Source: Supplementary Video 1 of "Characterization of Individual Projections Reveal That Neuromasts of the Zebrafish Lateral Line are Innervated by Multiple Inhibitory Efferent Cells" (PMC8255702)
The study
The lateral line senses water flow through clusters of hair cells called neuromasts. Sensory afferent neurons carry their signals to the brain; inhibitory efferent neurons in the hindbrain send projections out to the neuromasts. The authors use transgenic labelling, mosaic for the efferents, to map individual efferent cells in zebrafish larvae.

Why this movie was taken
To follow both kinds of projection during development of the posterior lateral line, which runs along the body. A living, anaesthetised embryo in agarose was filmed by light-sheet microscopy (10x objective) from 36 h post fertilisation for 16 h, one image about every 8 min. Cyan: Tg(HGn39D), eGFP in sensory afferents. Magenta: Tg(dmrt3a:GAL4;UAS:tdTomato), inhibitory efferents, expressed in only some cells. Top panel: overlay; middle: afferents alone; bottom: efferents alone. The images are maximum intensity projections, so projections on the other side of the body can also appear. Clock in hh:mm; scale bar 100 µm.

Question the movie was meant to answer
When, along what path and how fast do afferent and efferent projections grow along the posterior lateral line, relative to each other?

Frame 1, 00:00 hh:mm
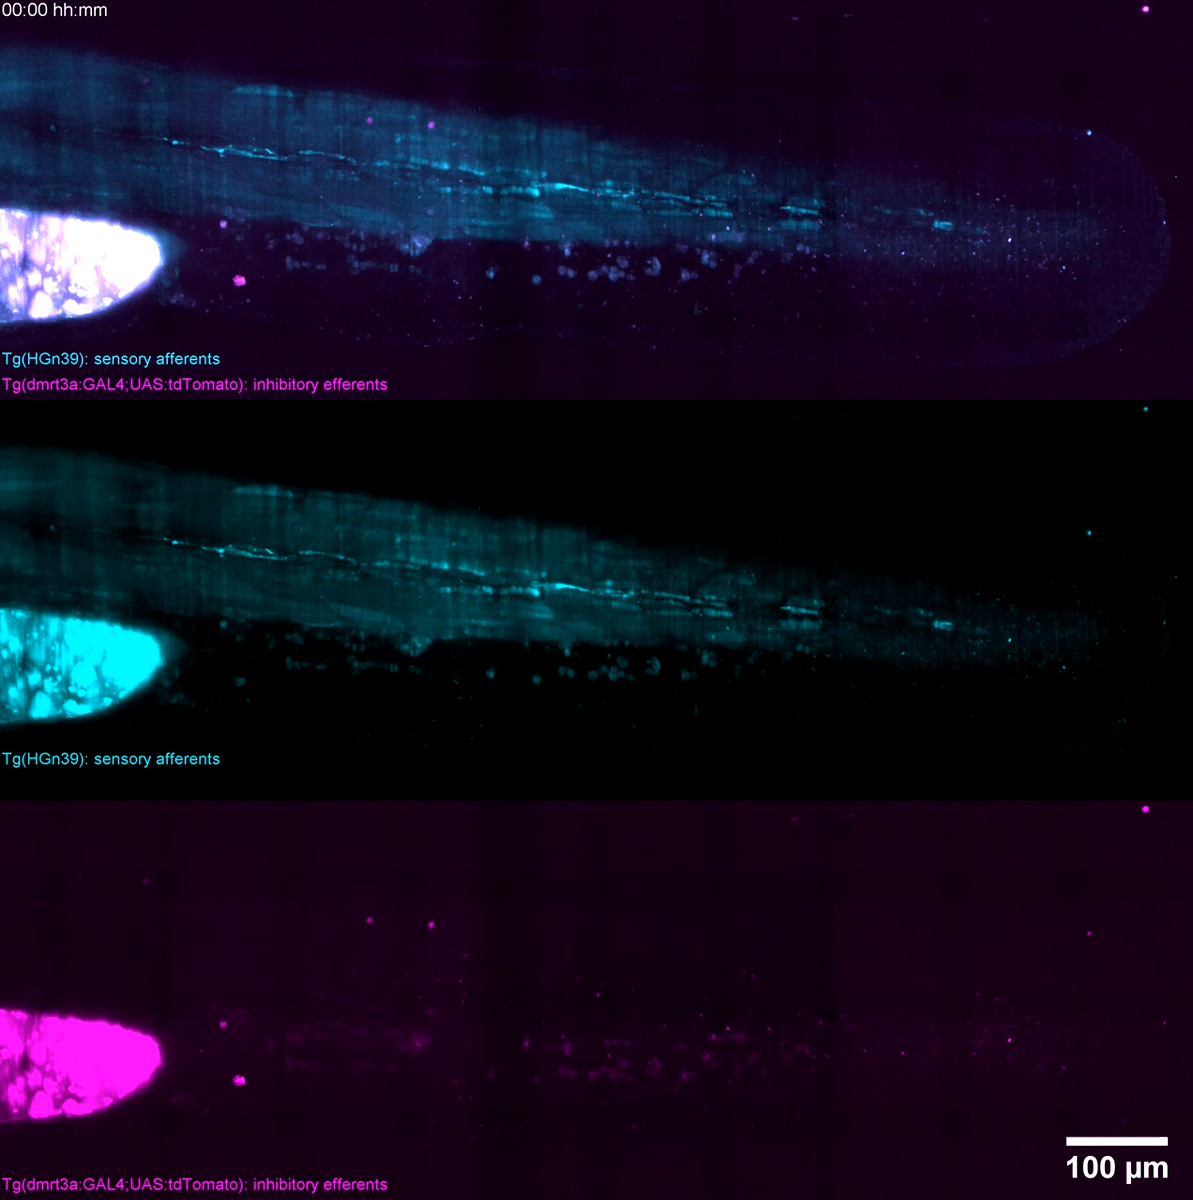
The posterior lateral line is a flow sensor wired in two directions. Afferent neurons, with cell bodies in a ganglion behind the ear, carry hair-cell signals to the brain, while hindbrain efferents send inhibitory axons out to the same neuromasts; other work suggests this damps responses to the fish's own swimming. Earlier studies also show that pioneer afferent growth cones travel with the migrating primordium, the cell group that deposits neuromasts along the horizontal myoseptum (PMC6718271). The movie asks whether efferents grow out with the afferents or later follow their path.

At 36 h post fertilisation, the field spans the end of the yolk extension, toward the head, to the tail fin fold. The afferent nerve has probably just passed the yolk: HGn39D eGFP marks a thin strand near the myoseptum that frays into a brush-like ending about 140 µm beyond the tip of the yolk extension, as expected of pioneer growth cones. The beads and short, somite-length rods farther tailward look more like muscle fibres, though a nerve from the other side could contribute.

No continuous tdTomato-labelled efferent axon is visible. Efferents have probably not reached this region, although mosaic expression could hide some. The yolk and many rounded ventral spots appear in both channels, so they are probably autofluorescent rather than neuronal.

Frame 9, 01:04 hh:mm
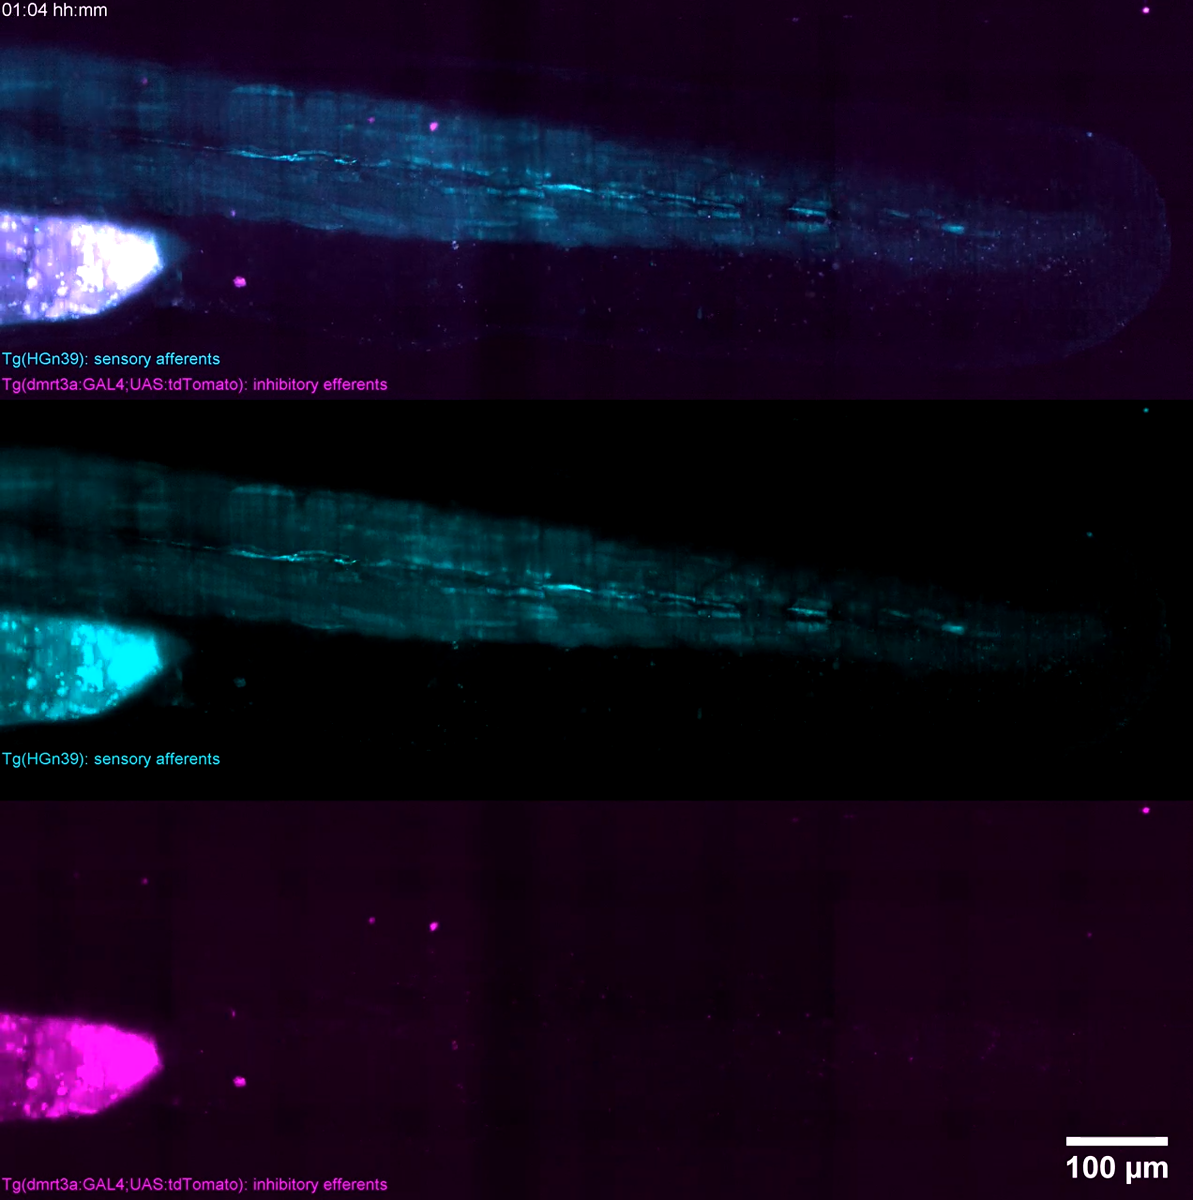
The afferent nerve is growing tailward along the myoseptum, and its pioneers lead with exploratory growth cones. The frayed ending of the HGn39D eGFP strand advances about 65 µm in this hour: fine, branched leading processes reach fresh ground, and a brighter clump follows roughly 60 µm behind. In other studies primordium cells move at about 1 µm per minute (PMC5393887), so this pace suits growth cones travelling with the primordium, which is itself unlabelled here. The front moves over the fixed pattern ahead of it. The short rods near the tail tip shift only about 10 µm tailward and those nearer the trunk less, as expected of muscle fibres in a tail that is elongating or straightening.

tdTomato still shows no efferent axon, so the afferents are entering this stretch without a labelled efferent beside them.

The rounded ventral spots vanish from both channels within about the first half hour, so they were not growing neurites. They lie where the caudal vein runs; they may be stalled blood cells that washed away, though bleaching of autofluorescence is possible, and the yolk also dims.

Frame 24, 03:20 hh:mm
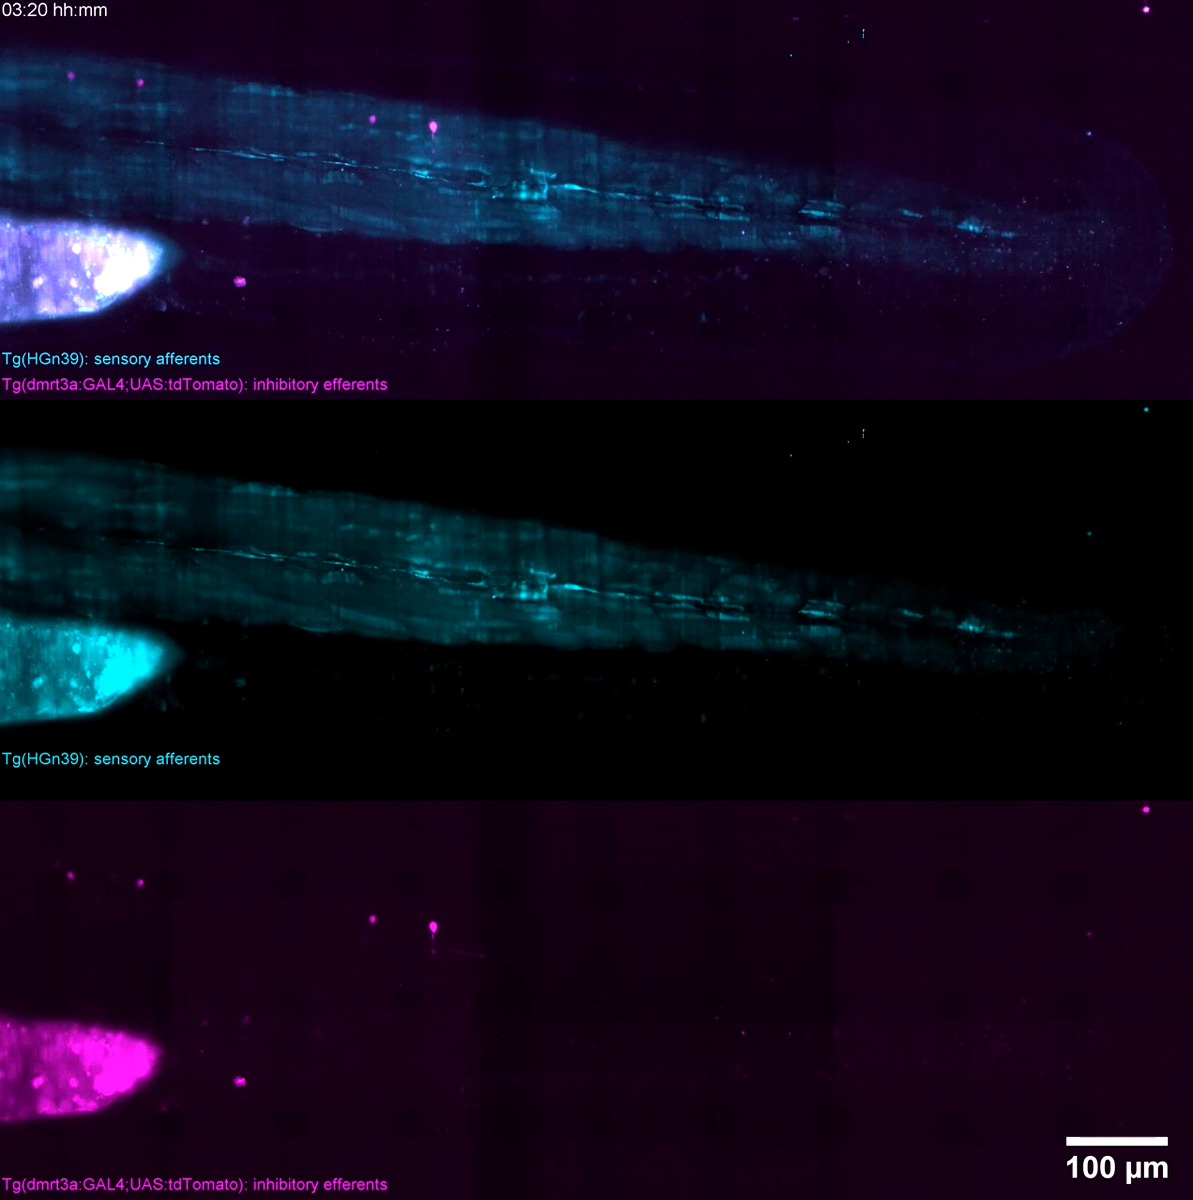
The afferent front keeps advancing along the myoseptum and reaches mid-tail by 03:20. Its splayed, HGn39D eGFP-bright tip covers roughly 190 µm since 01:04, or about 80–85 µm per hour, leaving a thin, continuous strand behind. The leading processes repeatedly spread and arch around rounded, unlabelled bodies, which fits pioneer growth cones holding on to the primordium or the proneuromasts it makes. By 03:20 the tip overlies static bright beads, probably muscle, that blur its exact position. A second, smaller splayed clump falls behind and trails by about 120 µm; it may be follower axons, or the nerve of the other side seen through the body.

A tdTomato-positive cell in the dorsal trunk sends out a neurite that first descends, then turns tailward for about 50 µm. Its position and route fit a spinal interneuron, since dmrt3a is also expressed in the spinal cord, rather than a hindbrain efferent. Other dorsal cells brighten similarly. No efferent axon accompanies the afferents, though mosaic labelling could miss one.

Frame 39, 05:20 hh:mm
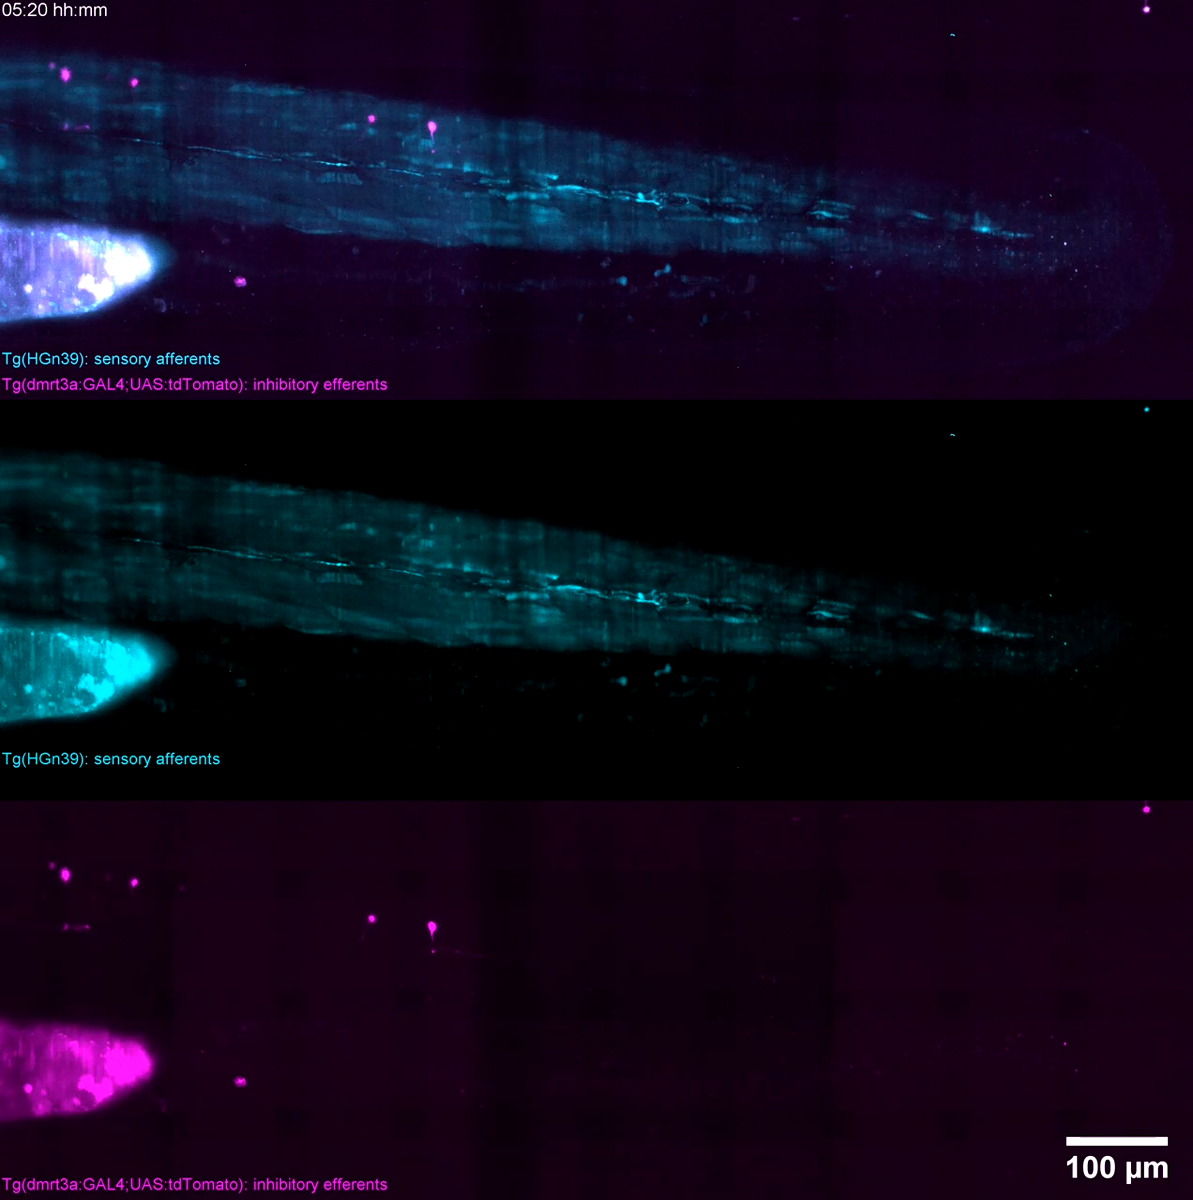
The afferent growth front keeps advancing along the myoseptum at a steady pace. Its HGn39D eGFP-bright tip moves about 110 µm tailward in two hours, and the fine processes ahead of it about 140 µm, or 55–70 µm per hour. Near 05:20 these processes form a loop around a rounded, unlabelled body, again as expected of growth cones riding the primordium. The front passes a bright rod that stays behind, and the rods farther tailward shift by only about 10 µm, supporting their reading as muscle fibres. The thin strand behind the tip persists, as expected of the elongating nerve, and the second splayed clump drops farther back and dims.

No tdTomato-labelled efferent follows that front. Near the trunk edge of the field, one dorsal cell brightens, and a short process, about 30 µm long, appears below it after roughly 04:40. It may be another spinal interneuron's axon, but it lies close to the nerve's level, so an efferent fragment cannot be excluded. The first neuron's tailward neurite has not lengthened, and its far part has dimmed.

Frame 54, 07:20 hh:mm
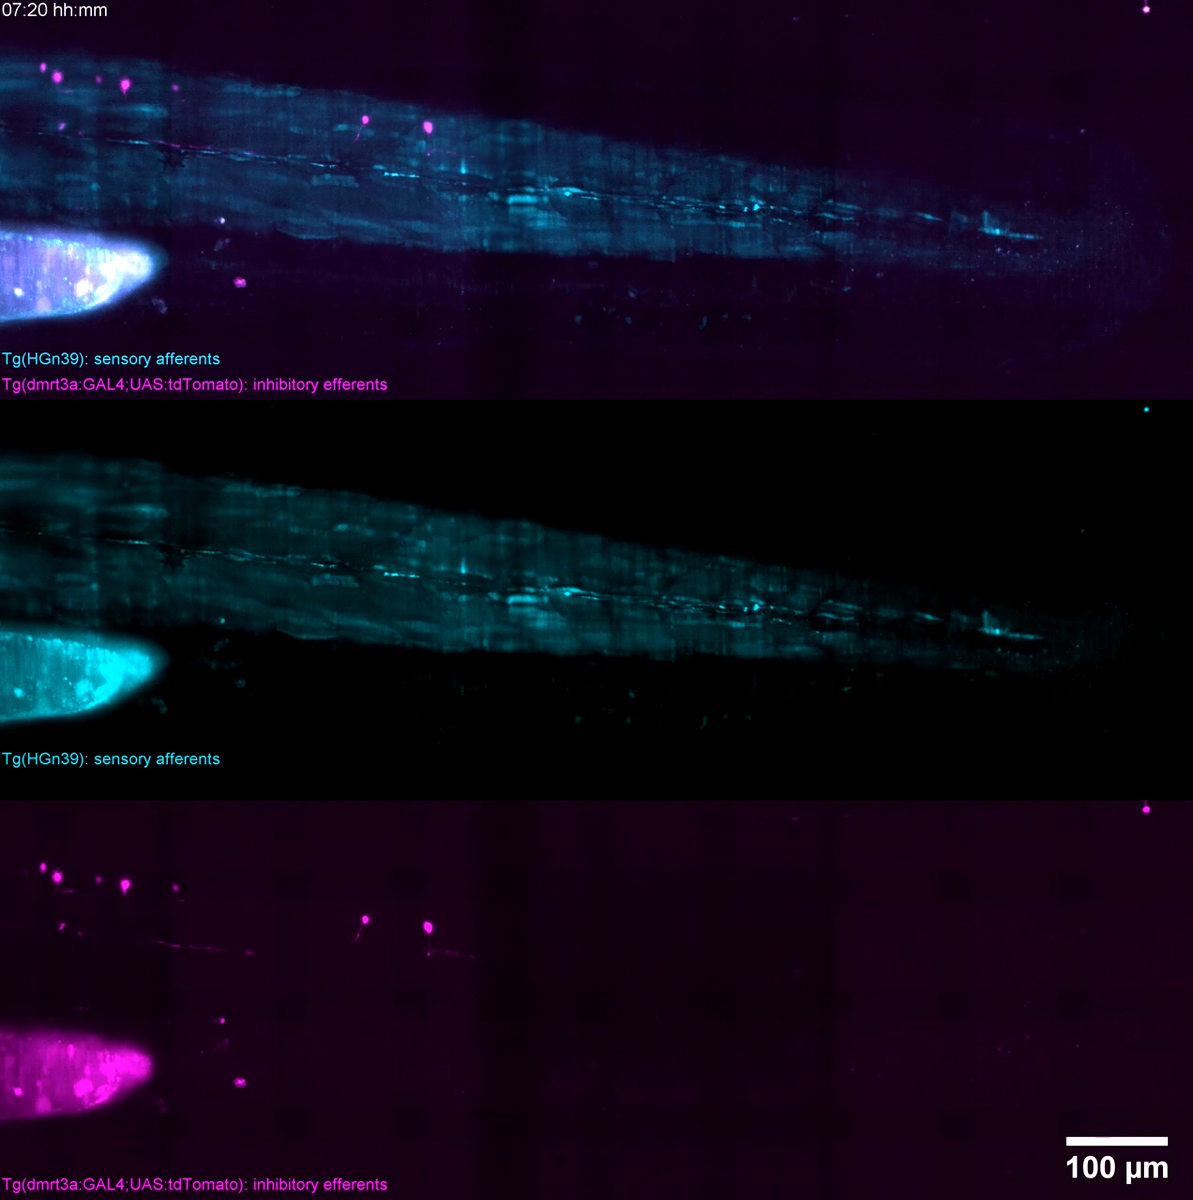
A tdTomato-labelled axon is now growing tailward along the afferent nerve, probably a hindbrain efferent. Its tip advances about 160 µm in two hours, roughly 80 µm per hour, and the process overlies the HGn39D eGFP strand near the yolk end. The short process seen after 04:40 was therefore probably this axon's leading part, not a spinal interneuron's. Crossed or overlying axons cannot be fully excluded in a projection, but following the nerve so closely suggests that the efferent uses the afferents, or their glia, as a track.

The afferent front meanwhile splits. From about 06:40 its fine leading processes fan into an upper group near the myoseptum and a lower one that angles ventrally, and the farthest gain about 130 µm, or 65 µm per hour, while a brighter clump lags 60 µm behind them. The two groups may be separate fascicles or the nerves of the two sides. The farthest processes lie about 560 µm ahead of the efferent, which is thus not riding with the afferent front.

More dorsal cells become visible, and the short ventral process of one mid-trunk cell brightens, which fits spinal interneurons switching on dmrt3a. The rods toward the tail tip barely move.

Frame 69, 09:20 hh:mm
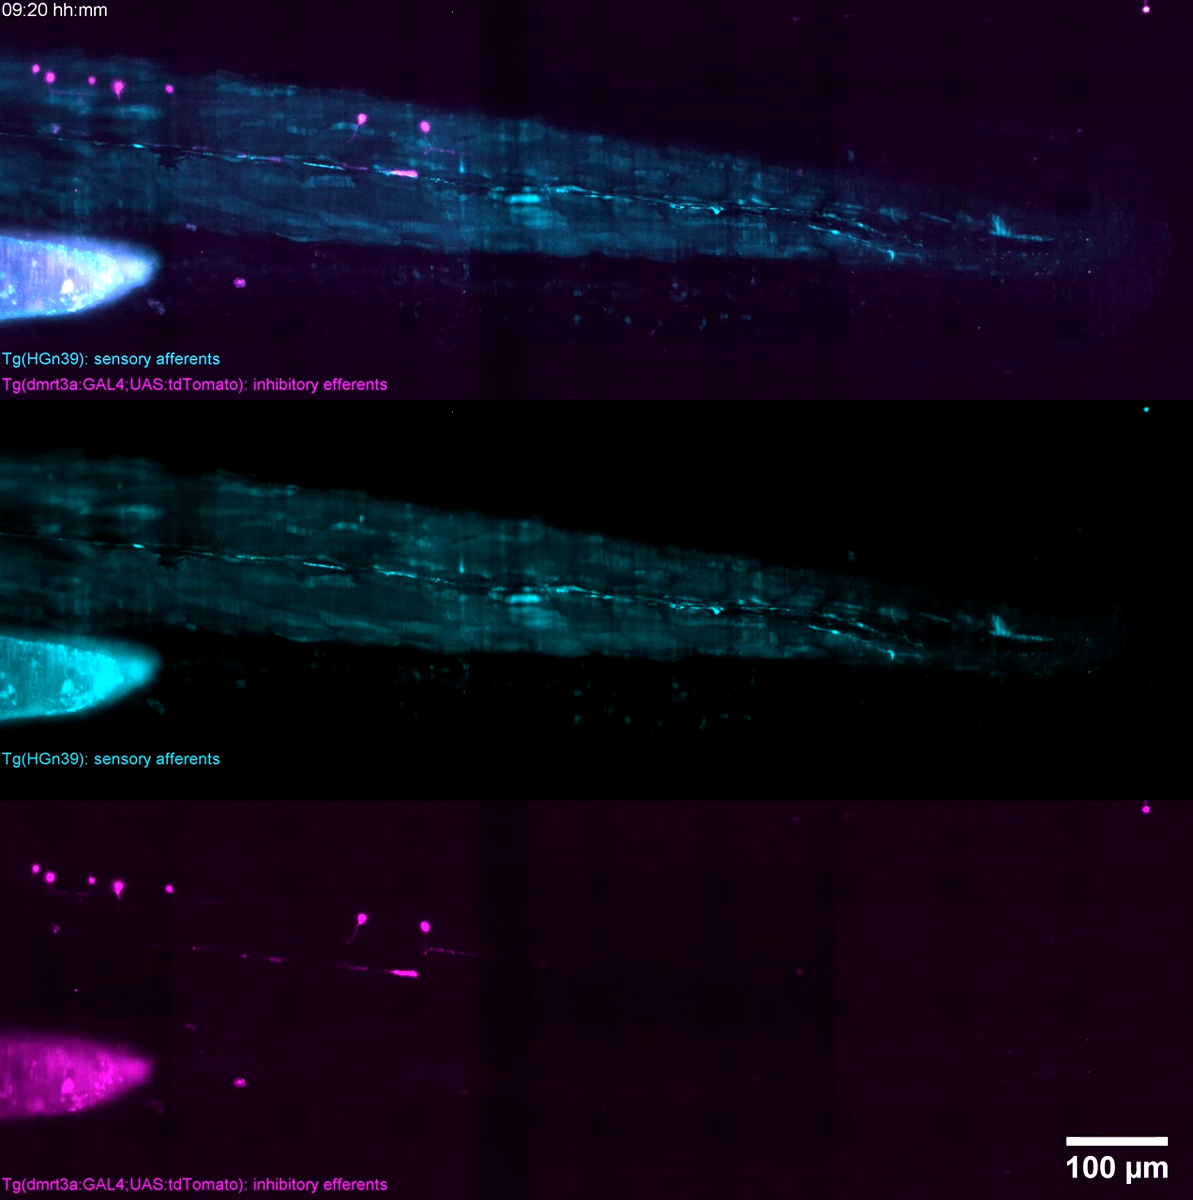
The efferent keeps tracking the afferent nerve, now with a clear growth cone. Its tdTomato-bright, elongated tip covers about 165 µm in two hours, again near 80 µm per hour. It seems to stop around 08:00–08:16 and then to reappear farther on, but it is crossing a stretch where its shaft is never visible, so a real pause cannot be told from steady growth out of view. The shaft behind is thin and beaded and overlies the HGn39D eGFP strand, strengthening the case that the existing nerve, or its glia, provides the track.

The afferents now extend as two oblique strands that leave the myoseptum and descend into the distal tail. The lower carries a bright swollen corner with fine processes beyond it, and the upper ends in branched filaments; the farthest points gain about 100 µm, or 50 µm per hour. This fits the unlabelled primordium dipping ventrally near its destination, although the two strands could be the two sides' nerves overlapping in the projection. The efferent still trails by roughly 510 µm.

The dorsal, probably spinal, neurons change little; the visible tailward neurite of one remains about 50 µm long.

